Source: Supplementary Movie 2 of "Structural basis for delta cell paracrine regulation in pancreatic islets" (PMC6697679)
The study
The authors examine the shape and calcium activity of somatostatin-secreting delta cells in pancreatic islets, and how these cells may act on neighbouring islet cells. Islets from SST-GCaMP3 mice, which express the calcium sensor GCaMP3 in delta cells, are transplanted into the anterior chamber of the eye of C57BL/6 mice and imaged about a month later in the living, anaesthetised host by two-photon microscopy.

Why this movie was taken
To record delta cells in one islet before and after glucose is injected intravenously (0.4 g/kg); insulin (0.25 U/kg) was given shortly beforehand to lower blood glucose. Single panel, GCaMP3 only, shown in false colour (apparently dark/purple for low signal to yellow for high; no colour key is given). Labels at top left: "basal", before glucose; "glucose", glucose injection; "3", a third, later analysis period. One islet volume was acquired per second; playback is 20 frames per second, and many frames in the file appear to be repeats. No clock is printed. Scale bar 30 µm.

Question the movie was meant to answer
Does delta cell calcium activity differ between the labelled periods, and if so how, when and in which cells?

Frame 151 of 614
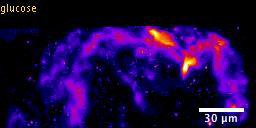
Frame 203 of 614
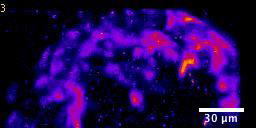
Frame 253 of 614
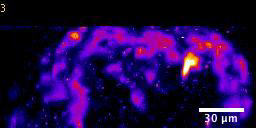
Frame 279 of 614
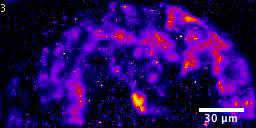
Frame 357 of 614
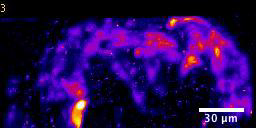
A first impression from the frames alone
Deep body and its apparent process show independent calcium bursts. Seen: the strand is bright at 193 while the body is modest. In my notes the strand bursts alone at 217 and the body alone at 225 and 249. At 279-280 and 315 the body is very bright while the strand stays faint, with little graft shift. Known: mouse delta cells carry processes of 2 to 27 µm, and release sites may lie away from the soma. Inference: either one delta cell has separately controlled calcium compartments, so somatostatin release could be local, or two touching delta cells do not couple. Both would matter for how delta cells reach their targets.

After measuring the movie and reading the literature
Delta cell and adjoining strand flash separately
In one islet in a living mouse, a deep delta cell flashed with calcium ten times without the strand that seems to leave it, a behaviour the paper already reports for delta cell processes, but the movie cannot show whether the strand belongs to that cell or to a neighbour.

What cannot be tested comes first: this file has no separate z-planes and no membrane label, so whether the strand and the deep body are one delta cell is undecided. All counts below concern one pair in one movie.

The reader's observation holds. The body bursts ten times, all in period '3'; the strand bursts at 165-167, 193, 217 and 581. Compared with quiet frames in which the surrounding tissue looks the same, the strand exceeds z 2 at 0 of 10 body bursts (mean +0.6 ±4.2 grey levels), and the body at 0 of 4 strand bursts. A neighbouring ring-shaped cell exceeds it at 0 of 14, so motion does not explain the main bursts. The strand's silence is firmer than the body's, which rests on four events. Independence does not extend to the outer swelling, which rises at 2 of 10 body bursts and gives conflicting tests.

The reader did not mention a faint extension at the opposite end of the body. It brightens at 10 of 10 body bursts. A spill check supports a real, directional structure: the change is 19 grey levels towards it, 12 in the adjoining sector and -1 to +7 elsewhere at equal distance. The movie can therefore show an extension that follows a body, and the strand does not behave like it. The body burst also stops at the neck, and a blind factorisation groups body with foot but not strand. From this I infer, at about 55%, two touching delta cells.

Several results go the other way. The foot also rises at the strand burst at 167 (z 2.3 as grey levels, 4.0 as a ratio). The neck rises slightly with the body, perhaps by blur. Strand and body look continuous and correlate at rest, though the ring cell does so similarly. Width does not discriminate. One cell with an independent process therefore remains at about 40%.

In the resting movie, some touching regions fire together and others partly apart, without known cell identity.

The source paper already reports the main point. Fig. 3 is titled for filopodial calcium spikes independent of the soma, from five cells of this dataset, and the text infers independent somatostatin release. I also looked at Figs 1, 2 and 5 and Supplementary Figs 1 and 8; none recognisably shows this pair. Figs 2a and 5c show delta cells lying against one another, which makes a neighbour plausible. What remains is one case contrasting a following and a silent extension, useful mainly as a caution.

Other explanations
1. One delta cell whose long process fires independently (about 40%; inferred). For: Fig. 3 of the paper reports this in five delta cells, with process-only peaks at 145, 155 and 178 s; the apparent continuity; process lengths of 2-27 µm in vivo fit. Against: it needs one extension to follow at 10 of 10 and another at 0 of 10; in Fig. 3 soma and process also share a peak at 148 s, which was not seen here. Cannot be tested without z-planes or a membrane label.

2. Depth or graft motion (under 4% for the main bursts). For: the top edge moves by up to about 30 rows; the swelling flickers. Against: depth-matched z 14.0 for the strand at 217 and 5 to 20 for the body; ring cell 0 of 14.

3. Noise, saturation, repeats or colour scaling (about 1%). Bursts are large and recur; saturation clips peak size only.

4. One shared signal with a delay. No clear peak within ±4 decoded frames (maximum 0.20), but four strand events cannot exclude it.

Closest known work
Nearest: PMC6697679 (opened; source paper), same preparation and dataset, same claim in five cells, Fig. 3. What is left as new is small: in this one pair, a second extension that follows the body at 10 of 10 bursts, beside a strand that follows at 0 of 10.
PMC7909827 (opened, passages): review; 2-27 µm delta projections that are release competent, citing this work; no independent calcium test in the passages read.
PMC5767697 (opened, passages): beta-delta gap-junction coupling in mouse; delta projection function left uncharacterised.
PMC9007585 (opened, passages): zebrafish in vivo; a subset of delta cells has higher coupling with other delta cells; no process-level imaging seen.

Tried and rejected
Motion as cause (depth-matched frames, ring cell 0 of 14). Foot as blur of the body (rejected: directional). Width as a test of process versus soma (foot equally wide). Resting correlation as proof of one cell (ring similar). Swelling as part of the independent unit (tests disagree). Lagged coupling (too few strand events). Seconds: not used; 44 decoded basal frames against 120 s in the paper suggest dropped volumes.

